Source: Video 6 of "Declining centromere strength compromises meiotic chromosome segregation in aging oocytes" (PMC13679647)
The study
The authors compare eggs from young and older female mice, and manipulate centromere proteins in oocytes, to test what centromeres and spindle organisation contribute to meiotic chromosome segregation.

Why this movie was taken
It tests acute removal of CENP-A, the histone H3 variant that marks centromeres. A fully grown, prophase-arrested oocyte was injected with TRIM21 mRNA and a custom antibody against the CENP-A N terminus (Ab1), so that TRIM21 targets the antibody-bound protein for degradation (TRIM-Away), then released from arrest. Video 5 is the matching control; a commercial antibody (Ab2) was used in other movies. Microtubules are gray (mClover3-MAP4-MTBD) and chromosomes magenta (H2B-mScarlet). Single panel, live confocal imaging at 37°C, one z-stack every 6 min; whether frames are projections is not stated. The caption starts the movie at germinal vesicle breakdown (GVBD); the printed clock runs 0.0 to 14.0 h. Scale bar 10 µm.

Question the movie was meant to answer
How do the chromosomes and spindle behave during meiotic division in an oocyte treated to degrade CENP-A?

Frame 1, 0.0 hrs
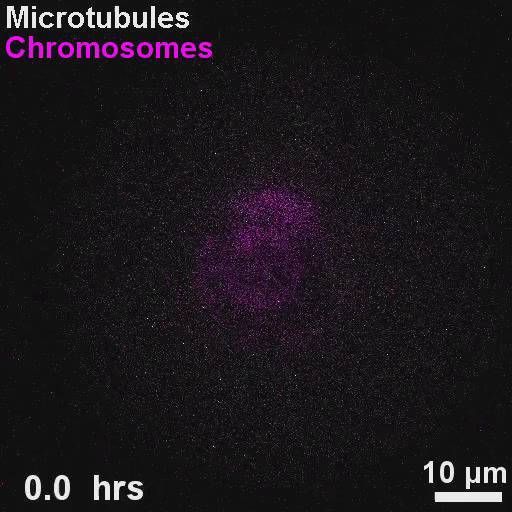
This is a mouse oocyte leaving prophase arrest. Normally, rising CDK1 activity dismantles the nucleus and 20 condensed bivalents enter the cytoplasm. Without centrioles, many acentriolar organizing centres, together with chromatin-driven nucleation, build the spindle. Each bivalent holds two homologues joined by chiasmata and cohesin. CENP-A nucleosomes mark the centromeres and, through CENP-C and the wider CCAN, support the kinetochores that grip microtubules. In other work, CENP-A laid down before arrest persists in oocytes for many months with little replacement. TRIM-Away tests whether the oocyte still needs that store: if losing it weakens kinetochores, alignment, spindle shape or anaphase could suffer, although existing CCAN might compensate. CENP-A itself is not imaged, so the movie cannot show how much was removed.

The oocyte is at the very start of division, with no spindle yet. H2B-mScarlet fills an irregular, two-lobed zone about 20 µm across, roughly the size of a germinal vesicle, and no separate bivalents can be made out. This fits a nucleus breaking down, with unincorporated H2B probably still in the nucleoplasm, though weak signal and focus could also hide condensed chromatin. The MAP4 reporter is faint and spread through the cytoplasm, with no detectable microtubule array around the chromatin.

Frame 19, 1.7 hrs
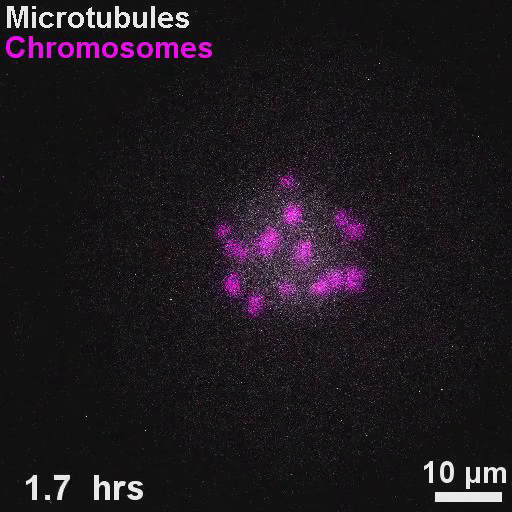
The oocyte has completed nuclear breakdown and entered prometaphase I, with its bivalents spreading through a young microtubule mass. The diffuse H2B zone resolves into condensed spots by about 0.5 h, as the first MAP4 reporter signal gathers along one side of the chromatin. By 0.8 h the nuclear haze has gone, probably because free H2B dispersed once the envelope opened, and the chromosomes are mostly clumped together. They then separate, and by 1.7 h about a dozen distinct bodies occupy a region roughly 20 µm across, many near the edge of a hazy microtubule ball without clear poles. Fewer than 20 are countable, probably through overlap or focus.

In other mouse oocyte studies, acentriolar centres and Ran-GTP around chromatin build such a ball, and motors on chromosome arms help push bivalents outward. These steps depend little on stable kinetochore attachment, so their progress says little yet about losing CENP-A; alignment and anaphase will be the stronger tests.

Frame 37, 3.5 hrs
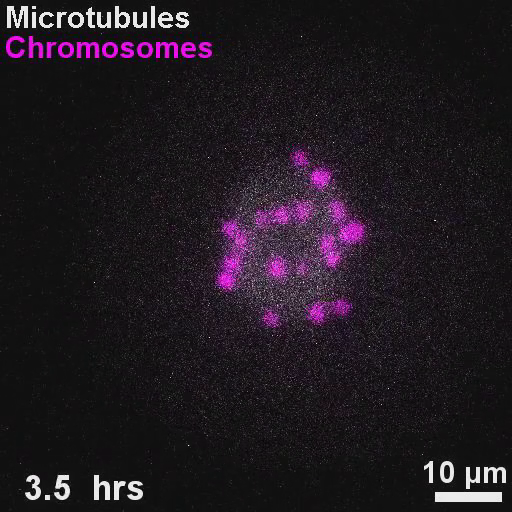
The oocyte remains in prometaphase I, its bivalents still moving over a microtubule mass that is starting to elongate but has no evident poles. About 15 chromosome bodies are distinguishable by 3.5 h, many around the edge of the MAP4-marked mass. They change neighbours and positions between time points without settling into a plate. From about 2.6 h their spread along one axis grows from roughly 18 to 24 µm, while their spread across it hardly changes, and the microtubule mass itself lengthens along that axis from about 21 to 24 µm.

Both changes fit early bipolarization, in which KIF11 slides antiparallel microtubules apart in mouse oocytes [PMC12457643], although rotation of the mass could contribute. Bivalents on the outside probably reflect outward forces on their arms and mostly lateral, unstable microtubule contacts. Normal oocytes also build stable end-on attachments slowly, over hours. Even so, the matching control oocyte has gathered most bivalents into a column between two chromosome-free microtubule sides by 3.5 h. Congression therefore looks slow here, from weak kinetochores, slower spindle sorting or ordinary variation between oocytes.

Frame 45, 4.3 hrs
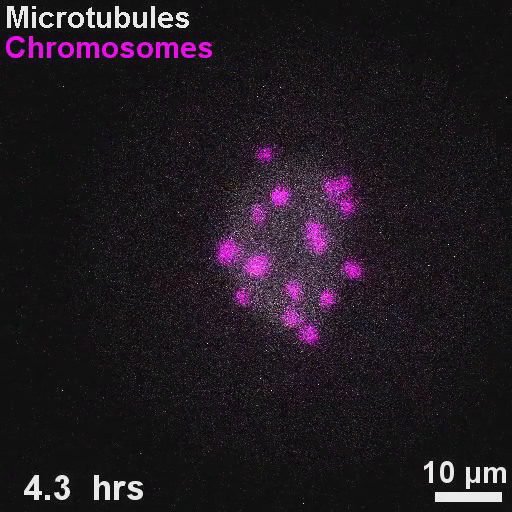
The oocyte stays in prometaphase I, and its bivalents are still unaligned on a lengthening microtubule mass without clear poles. Many bivalents change neighbours between time points, and by 4.3 h several lie over the interior of the mass, where at 3.5 h most traced its edge. That could be early inward movement, but bivalents above or below the mass would look the same.

Two bivalents behave differently, staying near opposite ends throughout, one of them beyond the visible MAP4 signal. They set most of the chromosome spread, which edges from about 24 to 27 µm, but the MAP4-marked mass also lengthens slightly, to about 26 by 19 µm, so the spindle is probably still bipolarizing. The outliers have probably not engaged microtubules that would draw them to the middle. In other mouse oocytes, bipolar sorting lets bivalents travel over the spindle surface into a prometaphase belt [PMC12457643]. None is evident here, although the matching control holds most bivalents in an equatorial column by this age. With elongation under way, slow spindle assembly alone is a less complete explanation, and weakened kinetochores remain possible.

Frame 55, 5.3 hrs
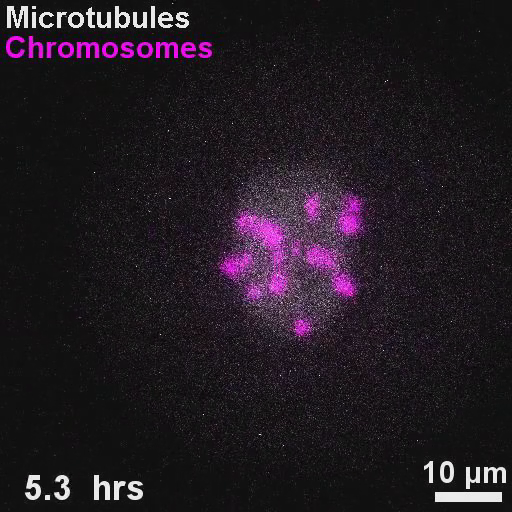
The oocyte has begun to congress its chromosomes, drawing most bivalents into a broad, loose belt across the microtubule mass. Until 4.8 h they remain scattered, reaching about 29 µm end to end. By 5.0 h all but one at each end lie within a band about 13 µm deep, and MAP4-marked microtubules extend beyond it on both sides. The bivalent at one end is no longer visible there from 5.1 h, having moved inward or out of focus; the opposite one stays apart. The microtubule mass remains about 26 µm long while the bivalents move in, so the spindle keeps its elongated form as the chromosomes redistribute along it.

The gathering, with clumps still rearranging at 5.3 h, suggests two opposing microtubule sides are emerging, though no focused poles are visible. In other mouse oocytes, this sorting supports belt formation before stable end-on attachment. The treated bivalents can therefore probably still move along microtubules, but this does not show that their kinetochores are intact. The matching control reached a comparable arrangement by about 3.3 h, so congression is late here.

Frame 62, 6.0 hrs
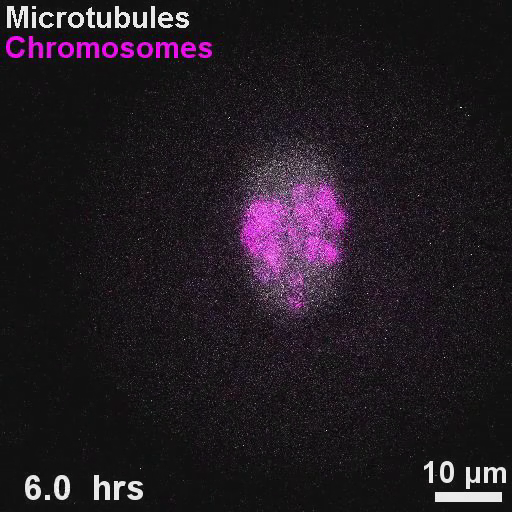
The oocyte is becoming more clearly bipolar while its bivalents gather into a compact but still untidy group, so it remains in prometaphase I. The MAP4-marked mass, already elongated, keeps its length of about 26 µm and narrows from about 19 to 16 µm, with chromosome-free microtubules at both ends but no sharply focused poles. Bivalents cluster first on one side by 5.7 h, then on the other, and by 6.0 h the main group has narrowed from about 21 to 16 µm. It is still about 15 µm deep along the spindle, so this is mostly lateral gathering, not a flat metaphase plate.

Microtubule bundling and antiparallel sliding probably draw the spindle and its chromosomes inward, although rotation could exaggerate the narrowing. The lone bivalent stays near one end through 5.9 h, then looks longer and fainter, reaching toward the group. It may be starting to be pulled along the spindle axis, but a focus change could also explain this. Lasting kinetochore attachment is still unproven. At the same age the matching control has a similar-sized spindle but a thinner, flatter chromosome plate.

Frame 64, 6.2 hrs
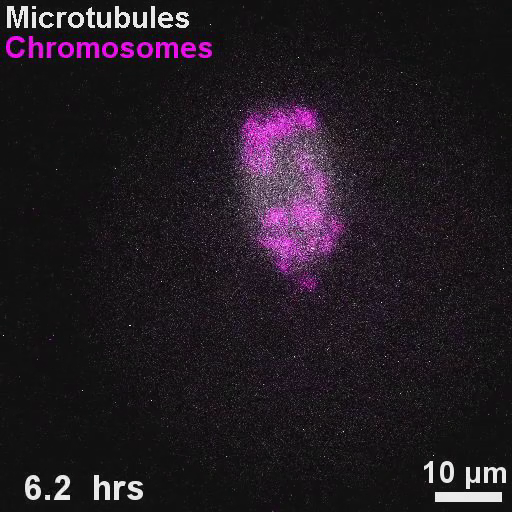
The oocyte has probably entered anaphase I without first forming a flat metaphase plate. The chromosomes begin spreading along the spindle by 6.1 h, and by 6.2 h they form two uneven masses about 15 µm apart, with MAP4-marked microtubules between them. One mass now caps its end of the spindle, where chromosome-free microtubules lay before. It advances roughly 12 µm in 12 minutes while the other shifts little, so whole-spindle movement probably adds to the separation.

APC/C activation probably let separase cut arm cohesin and free the homologues, although H2B cannot show whether each bivalent split. A thin chain between the masses could be lagging chromosomes. The lone body again lies apart at its end, weakening the earlier idea that it was being pulled inward.

In other mouse oocytes, the checkpoint tolerates some misalignment, so this disorder could reflect weak kinetochores, early anaphase or both. The directed separation suggests that many kinetochores still work.

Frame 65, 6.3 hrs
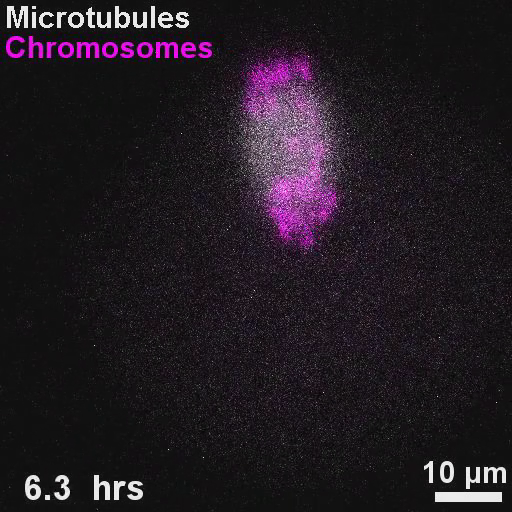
The oocyte continues anaphase I while its whole spindle travels toward the nearer cortex. The leading chromosome mass advances about 8 µm in 6 min and the trailing mass follows by about 4 µm in the same direction, so their centres separate from roughly 15 to 19 µm. MAP4-marked microtubules fill the longer gap more clearly, consistent with a central spindle whose antiparallel microtubules are sliding apart. The shared movement is probably actin-driven, as in other mouse oocytes, and brings the leading set close to the faint oocyte edge, where a polar body could form. No membrane bulge or furrow is visible yet.

Several weaker chromosome signals remain between the masses, mostly along one side, strengthening the case for lagging chromosomes or stretched, incompletely separated bivalents. The formerly lone body now touches the trailing mass, though overlap could explain this. Poleward separation is therefore broadly effective but uneven; equal segregation of homologues cannot be judged.

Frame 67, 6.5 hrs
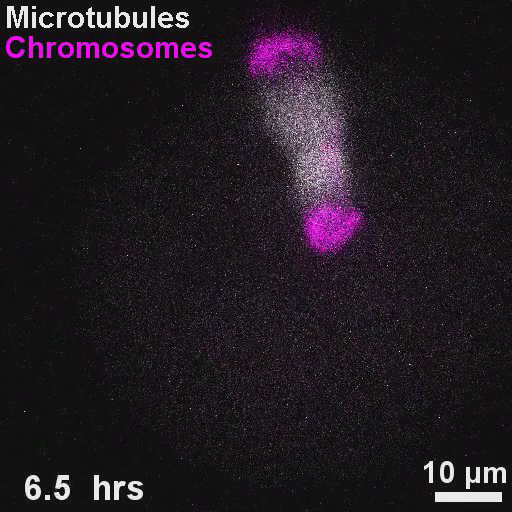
The oocyte is in late anaphase I, and its spindle is now mainly elongating rather than travelling to the cortex. The two chromosome sets move from about 19 to 27 µm apart in 12 minutes. The leading set makes most of its advance by 6.4 h and then slows near the oocyte edge, while the trailing set swings sideways and then moves inward. MAP4-marked microtubules form a longer, thinner column between them, consistent with a central spindle still pushing by antiparallel sliding. Its narrowing toward the trailing set could reflect bundling or early furrow squeezing, but no furrow is visible.

The trailing set compacts into one smooth mass, and the leading set becomes a curved cap. Most chromosome signals between them disappear, leaving a faint streak along one side. Many laggards have therefore probably joined a set, weakening the idea of widespread unresolved bivalents, though a lingering chromatin bridge or loss of focus remains possible. Bulk separation thus proceeds despite poor alignment, but its accuracy is unknown.

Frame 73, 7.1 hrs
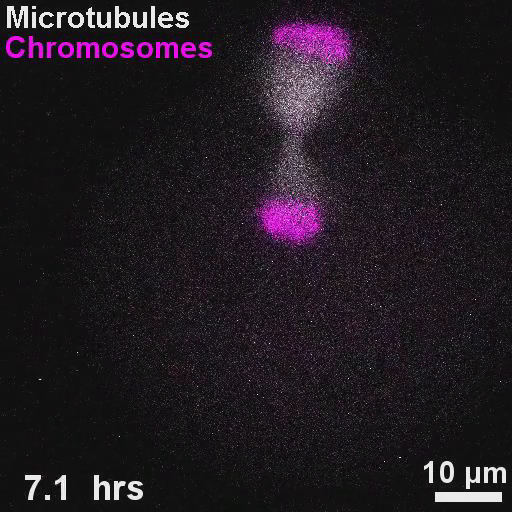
The oocyte has switched from separating its chromosomes to dividing its cytoplasm, and polar body extrusion is probably underway. The two sets peak at about 29 µm apart by 6.6 to 6.7 h and settle at about 27 µm, so spindle elongation has stopped. Between them the MAP4-marked microtubules develop a waist by about 6.6 h, which tightens to a neck roughly 3 µm wide at 7.1 h. An actomyosin ring, positioned by signals from the central spindle, is probably squeezing the bundles together. This supports the earlier furrow idea, although the membrane is unlabelled. The leading set lies beyond the main rounded cytoplasm, as expected inside a forming polar body. The whole spindle also turns by about 25°, perhaps as the furrow closes unevenly.

Most of the faint chromatin streak disappears, but a weak H2B focus stays beside the waist, on the polar body side, from 6.7 to 7.0 h and is only just detectable at 7.1 h. It could be a late chromosome or a chromatin bridge caught near the division plane, so clearance is not secure. Bulk anaphase thus leads into cytokinesis despite the treatment; chromosome counts remain unknown.

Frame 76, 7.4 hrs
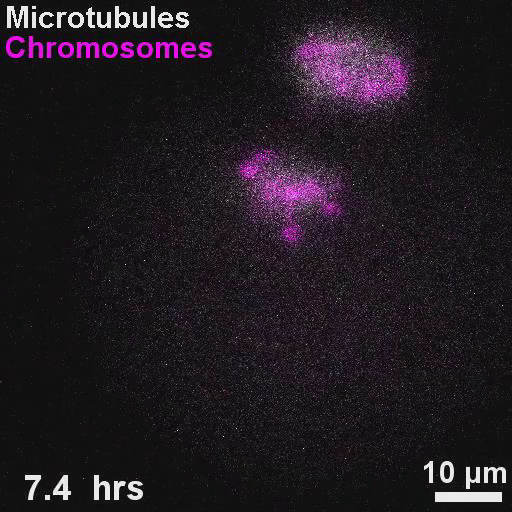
The oocyte has divided its spindle between egg and polar body and is moving straight into meiosis II. The MAP4-marked neck thins at 7.2 h and breaks by 7.3 h, probably as the ring closes and central-spindle microtubules disassemble. The chromosome sets then draw back from about 27 to 20 µm apart, consistent with loss of the pushing spindle.

The weak H2B focus beside the waist becomes distinct at 7.2 h, lies on the polar body side as the neck breaks, and is faint by 7.4 h. It is probably a late chromosome or a bridge remnant left near the division plane, so bulk separation was not quite complete.

The egg's compact set loosens, and by 7.4 h several bodies project from it, one on a thin tether, while MAP4 signal regathers around them. Rising CDK1 activity is probably letting a meiosis II spindle form without interphase, and arm-directed motors may push chromosomes outward. The projecting bodies could be dyads or prematurely separated chromatids; H2B cannot distinguish them. The polar body set also spreads through microtubules.

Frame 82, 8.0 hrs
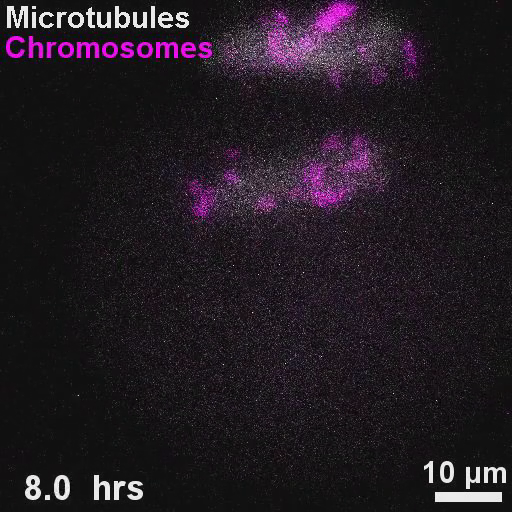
The oocyte has built an elongated meiosis II spindle within about 12 minutes, but is not holding its chromosomes at the middle. By 7.6 h, MAP4-marked microtubules extend on both sides of a central chromosome cluster, while several bodies lie toward the ends. The spindle then turns roughly parallel to the polar body boundary, a common meiosis II position. It lengthens from about 26 to 29 µm by 8.0 h, whereas settled meiosis II spindles in two control oocytes measure about 16 to 20 µm.

The cluster breaks up from 7.8 h. By 8.0 h one group sits at one end and a larger group in the opposite half, stretching chromosome spread to about 28 µm. This uneven scatter, with bodies between, does not look like anaphase II, and cytostatic factor normally blocks anaphase without fertilization. Unstable kinetochore attachment or prematurely separated sister chromatids could explain it and leave outward spindle sliding unopposed; unfinished congression is also possible.

A faint H2B remnant still lies between egg and polar body until about 7.9 h. The polar body's microtubules also lengthen into a spindle-like array with scattered chromosomes, so it probably shares the still-active meiotic cytoplasm.

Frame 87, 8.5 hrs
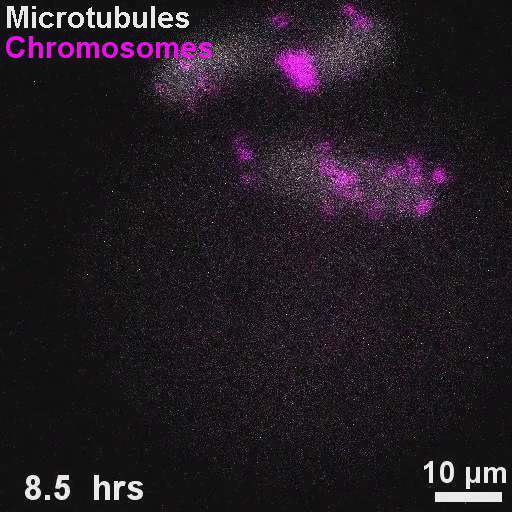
The egg keeps its meiosis II spindle but still cannot gather its chromosomes at the equator. Some bodies stay near the middle while others remain at both ends, and the balance shifts: several occupy one end until 8.2 h, but only a few remain there by 8.4 h as more collect at the opposite end. A short column across the middle at 8.4 h has loosened by 8.5 h, with the overall spread now about 33 µm. More than two hours after anaphase I onset there is no lasting alignment, whereas the matching control gathers its meiosis II chromosomes into a compact group within about two hours of its own anaphase. Weak or repeatedly corrected kinetochore attachments, or prematurely separated chromatids, could explain it; neither can be distinguished with H2B. The spindle also swings by roughly 25°, so alignment fails within a persistent but moving microtubule array.

In the polar body, about half of the visible H2B signal condenses into one bright mass by 8.3 to 8.5 h, with several chromosomes left outside, while its microtubules bend into two arms. This could be chromosome clumping or early degeneration, but the control polar body also develops a bright mass on bent microtubule arms, so it is probably not specific to the treatment.

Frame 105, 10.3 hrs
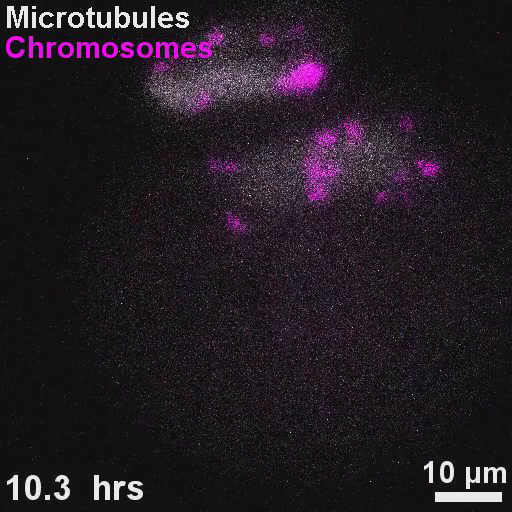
The egg keeps a bipolar meiosis II spindle and now holds part of its chromosome set near the middle, while other chromosomes stay stranded at both poles. Bodies are scattered along the spindle at 8.8 h, and an off-centre column at 9.1 h loosens by 9.4 h. From 9.7 h a central group persists, forming an uneven column about 12 µm tall by 10.3 h. This tempers the earlier view that the egg cannot gather chromosomes at its equator: it can, but incompletely. The spindle also looks broader, though rotation could contribute.

The central chromosomes probably have opposing pulls on paired sister kinetochores. The polar ones, some at or beyond the visible MAP4 signal about 34 µm apart, could have weak kinetochores or be single chromatids, which cannot biorient normally. No coordinated separation appears, consistent with continued cytostatic arrest.

In the polar body, the two microtubule arms give way to one main bundle by about 9.1 h, with the bright chromatin mass at one end, so its spindle is not maintaining a balanced bipolar arrangement.

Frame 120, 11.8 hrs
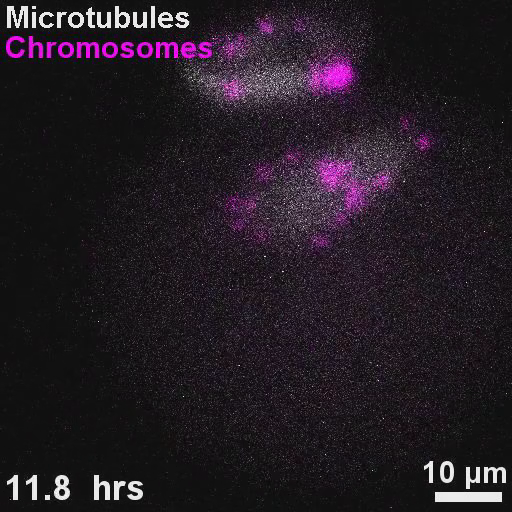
The egg stays in meiosis II with a bipolar spindle, but its chromosomes apparently keep redistributing between equator and poles. The central group is most compact at 10.8 h, with only a few bodies beyond each end. By 11.3 to 11.5 h it shrinks while an arc of chromosomes builds at one pole and several more collect around the other. By 11.8 h only two faint bodies remain at the arc's pole and the middle holds a larger, uneven group. The spindle also tilts by about 20° by then, so focus may exaggerate this reversal.

The persistent central group and lack of sustained separation argue against anaphase II. Unstable attachments being released and remade, or single chromatids switching poles, could explain the exchange. This weakens the earlier inference that the central chromosomes are mostly stably bioriented.

The polar body changes little: its bright chromatin mass stays at one end of the microtubule bundle.

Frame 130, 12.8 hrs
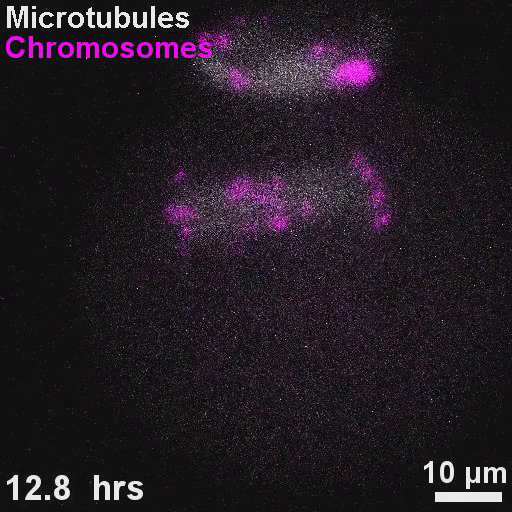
The egg stays in meiosis II and again fails to hold its chromosomes at the equator. The central group is tightest at about 12.0 h, splits into two clumps by 12.3 h, and by 12.8 h is a loose cluster about 13 µm long along the spindle. Meanwhile the sparsely occupied pole regains chromosomes: two or three bodies until 12.6 h become an arc about 11 µm tall by 12.8 h, facing a broken row at the opposite pole. The MAP4-marked spindle also swings back roughly parallel to the polar body boundary, so some arc chromosomes may simply have come into view.

As chromosomes leave the middle, the spindle lengthens from about 26 to 32 µm, probably because fewer bioriented chromosomes resist outward sliding, although the tilt could exaggerate this. The two polar rows superficially resemble anaphase II, but many chromosomes remain between them, so coordinated sister separation is unlikely. The recurring arc supports repeated loss of biorientation, from unstable kinetochore attachments or single chromatids; chromatids freed of cohesion move from one spindle end to the other in other mouse oocytes [PMC3898714]. Since the spindle stays bipolar, its collapse is not the cause.

The polar body's chromatin mass and microtubule bundle change little.

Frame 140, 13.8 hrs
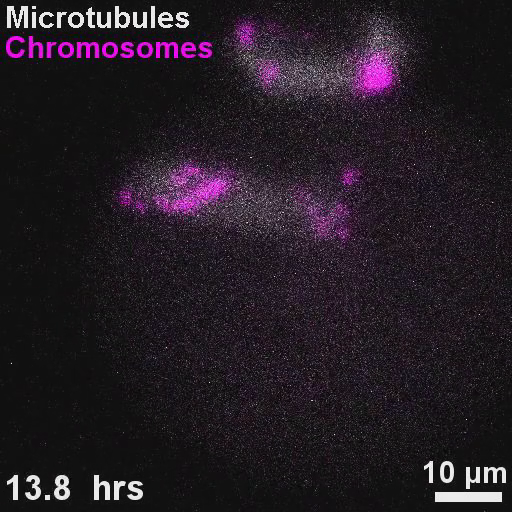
The egg stays in meiosis II but shifts from scattered chromosomes to a lopsided distribution, with most in one half of the spindle. At 13.0 to 13.1 h the arc-bearing end of the spindle hooks toward the egg interior, and by 13.3 h the spindle has straightened and the arc is mostly gone. From 13.5 h chromosomes gather off-centre, forming a dense, oblique group by 13.6 to 13.8 h, with a smaller, looser group toward the other pole and a nearly empty zone between.

This looks more like anaphase II than earlier rows did, but the groups are unequal, did not arise from a splitting plate, and stay about 21 µm apart between 13.6 and 13.8 h. Coordinated sister separation is therefore unlikely, though not excluded. Unbalanced kinetochore pulls, or single chromatids drawn one way, probably drive the gathering; tilt may exaggerate it.

In the polar body, microtubules now clearly extend past the chromatin mass as a second arm, so they are still remodelling.

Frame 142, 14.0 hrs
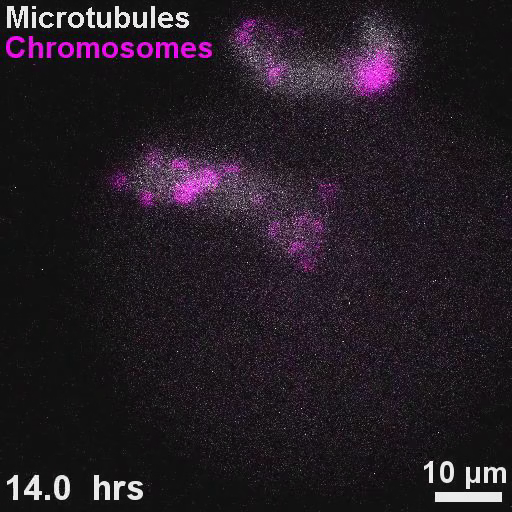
The egg ends the movie still in meiosis II, with its chromosomes unaligned and no second division visible. The larger group draws into a compact oblique bar about 7 µm long by 14.0 h, but several bodies separate from it toward the nearer pole. The smaller group loosens into at least five bodies as its end of the spindle bends toward the egg interior. The groups move from about 20 to 17 µm apart, with a faint body now between them. Bending or tilt may exaggerate this approach, but the absence of sustained separation further weakens the anaphase II reading.

Kinetochore attachments are probably still being lost and remade, or single chromatids are being pulled about. Over the whole movie, this treated oocyte completes bulk anaphase I and probably polar body extrusion after poor alignment, then fails to hold a metaphase II plate on a long, persistent spindle. The matching control forms a plate in both divisions and keeps its meiosis II chromosomes within about 10 µm, so the failure is not a general feature of this imaging. Linking it to CENP-A loss still needs a measure of depletion and more oocytes.

The polar body changes little.

